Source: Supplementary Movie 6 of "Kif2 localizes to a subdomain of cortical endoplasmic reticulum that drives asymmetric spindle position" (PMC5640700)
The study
The authors use transparent embryos of the ascidian Phallusia mammillata to ask how a specialised cortical structure, the centrosome-attracting body (CAB), affects microtubules and mitotic spindle position during early cleavage. Eggs readily translate injected mRNAs, so fluorescent fusion proteins can be followed live.

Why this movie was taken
It is part of the basic description of the CAB, before any functional test; no perturbation is described. It is a 3D rendering of confocal planes from a live embryo, labelled "8-16 Cell Stage" and "Vegetal View", with posterior at the bottom. Red is PH::Tom, a plasma membrane marker; green is EB3::GFP, a microtubule-binding protein that here shows the deeper cytoplasm. Single panel; the key gives a white circle as the symbol for the CABs, and the small coloured arrows are the rendering axes. There are 17 frames; no clock or scale bar is visible in the two frames checked, and the frame interval is not stated in the material available.

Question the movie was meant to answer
Can the CAB be seen from the membrane signal in a live embryo, and if so where is it and what does it look like over this period?

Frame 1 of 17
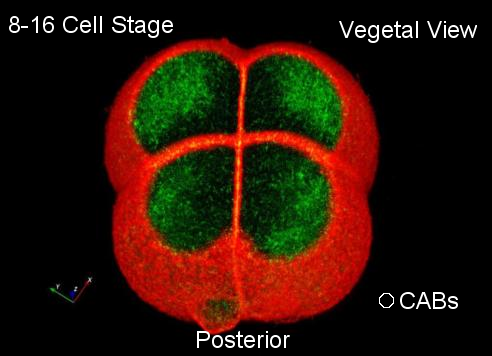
The embryo is a *Phallusia* embryo at the eight-cell stage, and its four vegetal blastomeres face us: the anterior A4.1 pair and the posterior B4.1 pair, meeting along the midline. The B4.1 cells carry the maternal posterior cortex. In other ascidian work this cortex condenses into one CAB per B4.1 cell, rich in cortical endoplasmic reticulum, polarity proteins and localised maternal mRNAs. The CAB draws one spindle pole toward it, so each B4.1 cell divides unequally, and over successive rounds a small posterior daughter inherits the germ-line material (PMC8691831). The movie asks whether PH::Tom, which marks plasma membrane, is enough to show this cortical site.

At this moment the four cells are undivided, with PH::Tom sharp along their shared contacts and no cleavage furrow among them. EB3::GFP is diffuse and uneven in the exposed cytoplasm, brighter toward the outer sides, and no spindle is resolved, so I can't stage the cell cycle. The B4.1 cells still show a broad sheet of posterior membrane, without a clear matched pair of CAB-like patches. One B4.1 cell bears a rounded posterior bulge beside the midline, its PH::Tom rim running into the cell's own outline and EB3::GFP showing inside. It is probably an outgrowth of that cell, though an attached fragment is possible; a polar body is unlikely, because ascidian polar bodies form at the animal pole (PMC10866705). Being single, it cannot be called the paired CABs.

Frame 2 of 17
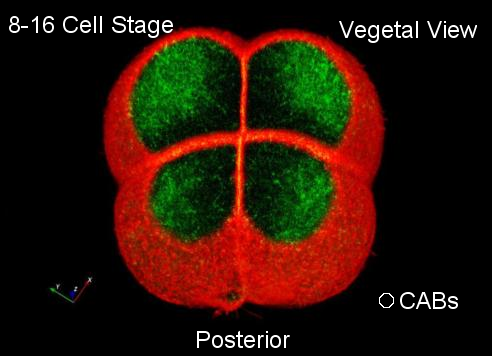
One B4.1 cell is pulling in its posterior outgrowth while all four vegetal cells remain undivided. The rounded bulge beside the midline has mostly flattened into the posterior outline, leaving a small EB3::GFP-containing spot, and fine PH::Tom-positive threads now project from the same place. A bleb-like outgrowth of B4.1 cortex, pulled back by actomyosin and leaving thin membrane processes, fits this better than a separate fragment, though I can't see its connection to the cell.

Part of the change may be a tilt, since the cut surface exposes less B4.1 cytoplasm and more A4.1 cytoplasm than before. The smaller B4.1 openings therefore don't show cell shrinkage.

EB3::GFP stays diffuse with no resolved spindle. PH::Tom is smoother and stronger near the posterior midline, where CABs are expected from other work, but mainly on one side and already so before. The paired CABs are still not identifiable.

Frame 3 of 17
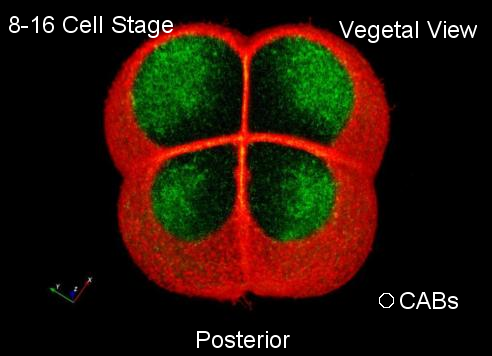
The B4.1 cell with the outgrowth has nearly finished smoothing its posterior surface: the EB3::GFP-containing spot beside the midline is gone, leaving a shallow notch with a few short PH::Tom-positive threads. This supports a retracting outgrowth over an attached fragment, although rotation out of view could also hide it. On the same side PH::Tom over the posterior surface has fallen by about a fifth since frame 1 and turned patchy, while the partner cell has barely changed.

The contact between the two B4.1 cells has also changed. PH::Tom now thickens into a small swelling on both sides, only faintly hinted at before. Its matched pairing is what two CABs would show, but it lies well forward of the posterior pole. A local membrane fold or ruffle within the contact is equally possible, so persistence and position in later frames must decide.

EB3::GFP is somewhat denser in the outer cytoplasm of all four cells, and sparse near the midline. Microtubules may be gathering there, but no aster or spindle is resolved, and none of the cells has begun a furrow.

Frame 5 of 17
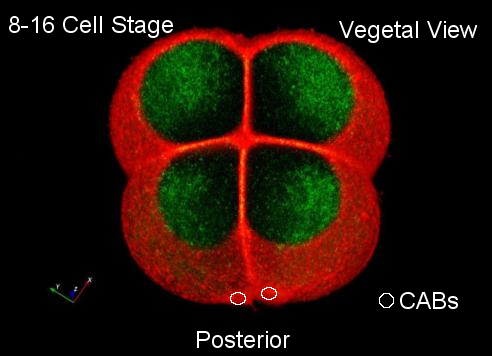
The two CABs are now placed: the authors' circles mark one at the posterior pole of each B4.1 cell, either side of the midline. Within and around them PH::Tom is smooth and dense, while the B4.1 surface farther out has become more mottled, with EB3::GFP showing through. The CAB is probably standing out partly because the neighbouring membrane signal thins. PH::Tom could be denser there because the membrane is folded, or richer in the phosphoinositides that PH domains bind; this movie can't separate these.

The paired swelling on the B4.1 contact has disappeared, so it was a transient fold or ruffle and not the CABs. The bright one-sided posterior cortex noted earlier probably included CAB membrane.

PH::Tom has also broadened where the four cells meet, perhaps a rearranging junction or membrane seen obliquely. The B4.1 posterior outline is rounder, which would suit approaching mitosis, but EB3::GFP still shows no spindle and no cell has furrowed.

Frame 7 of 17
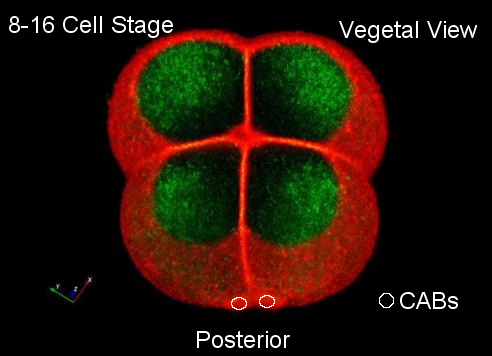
The two CABs persist as a pair at the posterior pole, now level with each other on either side of the B4.1 contact. The last thread between them has gone and the notch is only a slight dip, so the B4.1 cells now meet in an almost continuous posterior outline. Probably the cortex has finished relaxing after the earlier outgrowth, though a slight roll of the embryo could also level the pair.

PH::Tom stays dense and smooth at the CABs, while the surrounding B4.1 surface has lost roughly a tenth of its signal since frame 5 and becomes more mottled, with more EB3::GFP showing through. This strengthens the idea that the CAB stands out by keeping its membrane signal as its neighbours' thins. That might reflect surface folds flattening as the cells round, or less PH::Tom binding.

EB3::GFP remains weighted toward the outer cytoplasm of all four cells, with no focus or fibres reaching toward the CABs. With no spindle or furrow visible, CAB membrane is distinguishable before any visible sign of unequal division.

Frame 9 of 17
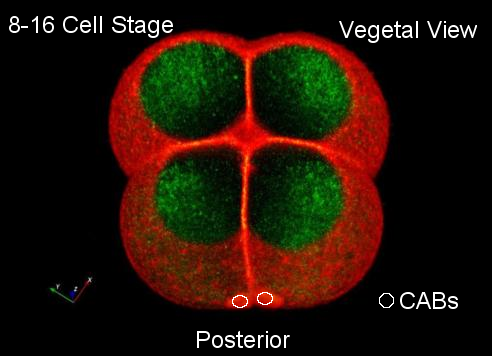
The four vegetal cells are rounding away from one another where they meet, while the CABs stay in place at the posterior pole. The PH::Tom-filled junction has widened steadily into a four-sided area with inward-curving edges, and the adjoining cell corners are blunter. Rising cortical tension before mitosis would do this, opening a small space lined by membrane; obliquely viewed membrane remains possible. The rest of the contacts stay narrow, so the cells are not separating generally. A small PH::Tom bump on the B4.1 contact just behind this junction is new, and probably a local fold.

PH::Tom over the outer B4.1 surface is still more mottled, whereas each CAB remains smooth and dense, with the patch on one side extending beyond its circle. The membrane contrast is therefore lasting and strengthening, although its cause is still unresolved.

EB3::GFP fluctuates in the outer cytoplasm without forming an aster or spindle, and no furrow has appeared, so approaching mitosis remains an inference from cell shape.

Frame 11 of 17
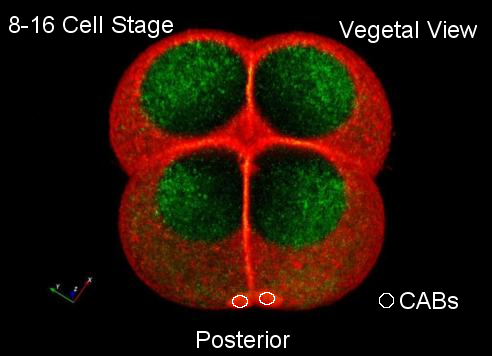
The four vegetal cells keep rounding up, and the B4.1 membrane outside the CABs keeps losing PH::Tom contrast. The space where the four cells meet is slightly wider, and the A4.1 cells now also part a little at the anterior end of their contact. Cortical tension rising over adhesion would do both, though more obliquely viewed membrane could contribute.

The PH::Tom bump on the B4.1 contact has persisted and enlarged, mainly toward one cell. It is therefore more than a momentary ruffle, perhaps a fold gathered as the contact is remodelled; its forward position and one-sidedness still separate it from the CABs.

EB3::GFP shows through more of the outer B4.1 surface, while the paired CABs stay smooth and dense at the posterior pole, so their contrast still grows mainly by loss around them. EB3::GFP also reaches somewhat farther inward in the A4.1 cells, but no aster, spindle or furrow is visible, so mitotic entry remains unproven.

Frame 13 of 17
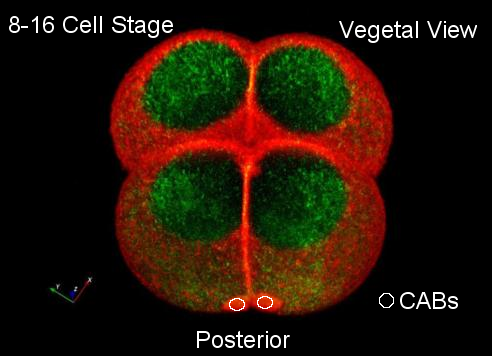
Microtubules are probably regrowing or becoming better organised, most clearly in the A4.1 pair. Their EB3::GFP has changed from fine grains to short streaks, some lined up, as expected of growing microtubule ends or small bundles. The streaks share no visible centre, so I still can't identify an aster, spindle or mitotic stage.

In the B4.1 cells, EB3::GFP now shows through more of the posterior surface, especially just in front of the CAB on one side. Microtubules may be collecting under this cortex as a spindle pole approaches, but the signal is diffuse and thinner overlying PH::Tom could also reveal it. Either way, the paired CABs stay dense in PH::Tom and now stand out as small, lens-like patches extending beyond their circles.

The four-cell space has widened, mainly as the A4.1 cells draw back from it, and its posterior corner is merging with the B4.1 fold. Continued rounding fits, though tilt could contribute. No cell has furrowed.

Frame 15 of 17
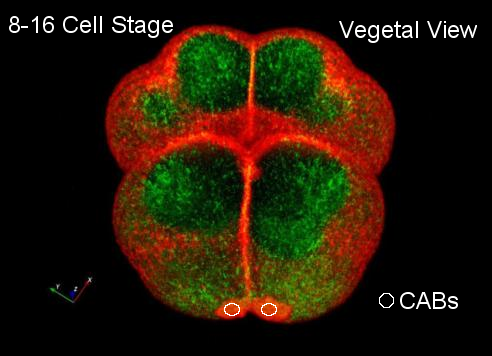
The A4.1 pair is now cleaving, which settles that these cells have been in mitosis. Each has furrowed inward from its outer anterior side, beginning as a slight flattening and then deepening quickly, so that EB3::GFP-rich cytoplasm now lies in a large region by the midline and a smaller one outside it. Those regions are presumably the future A5.1 and A5.2, though the link between them may not yet be severed. The frame 13 streaks were therefore probably microtubules of late-mitotic asters, and the earlier rounding was probably mitotic.

Both B4.1 cells are starting too, less advanced in this view. One cell's cytoplasm is notched on its outer side and lengthened toward the CAB; the other has a flatter flank crossed by a new PH::Tom band, as an early furrow would give. EB3::GFP has strengthened in front of both CABs, as posterior asters near the cortex would produce, but no pole is resolved and thinner overlying PH::Tom could reveal more of it.

The CABs have broadened, moved apart and now bulge slightly, remaining the densest PH::Tom on the outer surface. Stretching of the posterior pole, or a slight tilt exposing more of it, could explain this.

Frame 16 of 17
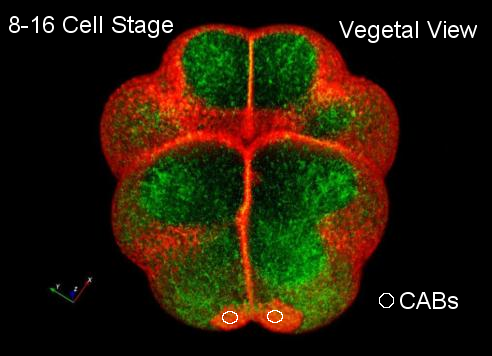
Both B4.1 cells are now clearly in cytokinesis. Their outer flanks have indented, and in the more openly sectioned cell the EB3::GFP-rich cytoplasm has narrowed to an hourglass between anterior and posterior lobes. In the other cell the PH::Tom band at the same level has strengthened and lengthened toward the midline, so its furrow is probably ingrowing too. The contact between the B4.1 cells kinks here, perhaps pulled or pushed by the contracting furrows.

The posterior part is narrower and carries the CAB, matching the unequal division known from other work, into B5.1 and a smaller CAB-inheriting B5.2. This view doesn't measure volume, and neither cell is visibly severed. EB3::GFP is streakier in the posterior lobe, as aster microtubules would be, but no pole is resolved.

The A4.1 pair is further along, with broad membrane between medial and outer daughters. The CABs have spread and separated further as the posterior pole extends, still the densest PH::Tom on the outer surface. The B4.1 contact fold has shrunk, supporting a passing fold.

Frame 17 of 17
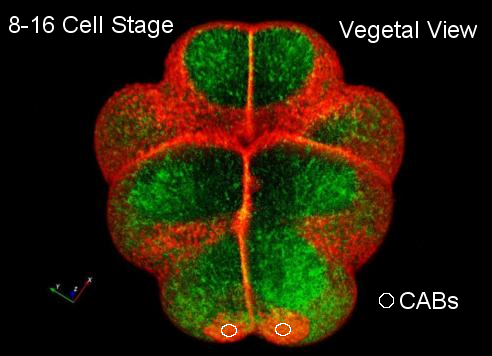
The B4.1 cells are close to finishing their division, with the CABs staying entirely on the posterior side. In the more openly sectioned cell the furrow has cut quickly from the outer flank, leaving EB3::GFP-rich cytoplasm continuous only near the midline; in its partner the PH::Tom band now reaches the shared contact. The contact thickens and kinks at this level, which supports furrow traction on it. Abscission isn't visible.

The future B5.2 cells are rounding into distinct lobes, and EB3::GFP has strengthened in both, most in the openly sectioned one. Aster microtubules would do this, but no pole is resolved. At the CABs themselves EB3::GFP stays below that of the adjoining lobe, so they do not stand out as sites where it gathers. The outer A4.1 daughters also bulge more, with deeper clefts beside their sisters.

The CABs have moved farther apart and both have broadened by about a fifth, probably as the posterior surface stretches. Across the movie, then, PH::Tom alone marks a paired posterior domain, visible before furrowing and retained through unequal cleavage. Its cause, and any pull on the spindle, remain untested here.

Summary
In the eight-cell embryo, the two posterior vegetal B4.1 cells each carry a CAB. From other work, this cortex holds maternal determinants and draws one spindle pole close, making division unequal. No frame interval is given, so times are frame numbers.

In frames 1–3 one B4.1 cell resorbed a posterior, probably bleb-like outgrowth. By frame 5 the marked CABs lay as a pair beside the midline. Through frame 13 all four cells rounded and the space between them widened, while the B4.1 membrane around the CABs became mottled and the CABs stayed dense in PH::Tom. EB3::GFP formed streaks by frame 13, probably microtubules of late-mitotic asters.

The A4.1 cells were furrowing by frame 15, when both B4.1 cells showed early furrows. B4.1 cytokinesis was clear at frames 16–17, each CAB lying wholly within a narrower posterior lobe, the future B5.2. The CABs broadened and moved apart. No spindle pole was resolved and no abscission was seen.

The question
The movie answers this clearly for the CAB's presence and position, and partly for its appearance. PH::Tom shows a pair of CABs at the posterior pole, one per B4.1 cell, either side of their contact. In frames 1–3 I could not pick them out; at frame 5 the authors' circles guided me. By frame 9 they were distinct smooth, dense patches, and by frame 13 lens-like. In frames 15–17 they bulged, broadened and separated, staying with the posterior lobes. The circles are smaller than the patches, so they mark position, not extent. This is one embryo, and rendering tilt affects apparent area, so true size and the cause of the dense signal remain open.

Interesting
First, the CAB stands out largely because PH::Tom weakens around it. Between frames 5 and 13 the surrounding B4.1 surface lost about 30–40% of its signal while the CABs held theirs; one B4.1 cell had begun dimming by frame 3, and the outer A4.1 surface dimmed less. Rounding may flatten surface folds elsewhere while CAB membrane stays folded, or CAB phosphoinositides may differ; bleaching could add a general fall. I am fairly sure of the pattern, unsure of the cause. Comparing PH::Tom with a lipid-independent membrane marker, plus electron microscopy, would separate these.

Second, the A4.1 furrows are the more advanced in this view (frames 14–15), but this probably does not mean that B4.1 runs a later cycle. In three companion movies of the same paper B4.1 furrows show first, one of them has all four vegetal spindles at similar mitotic stages, and *Phallusia* cell-cycle asynchrony is reported to begin only at the 16-cell stage (PMC5319837). Viewing angle or embryo variation is likelier. Histone imaging in several embryos would time anaphase in each pair.

Third, the bright CAB patches roughly doubled in area from frame 13 to 17. The cortex may stretch as the posterior lobes form; tilt and projection could contribute. EB3::GFP rose there too, but less than in the adjoining lobe, falling to about 0.6–0.7 of its level from near equal at frame 9. So the movie gives no sign that microtubules gather at the CAB; fewer microtubules there, or denser membrane hiding them, would both fit. I am moderately sure of the spreading, unsure of the microtubules. Surface-area measurements and en face microtubule imaging, with and without nocodazole, would test it.

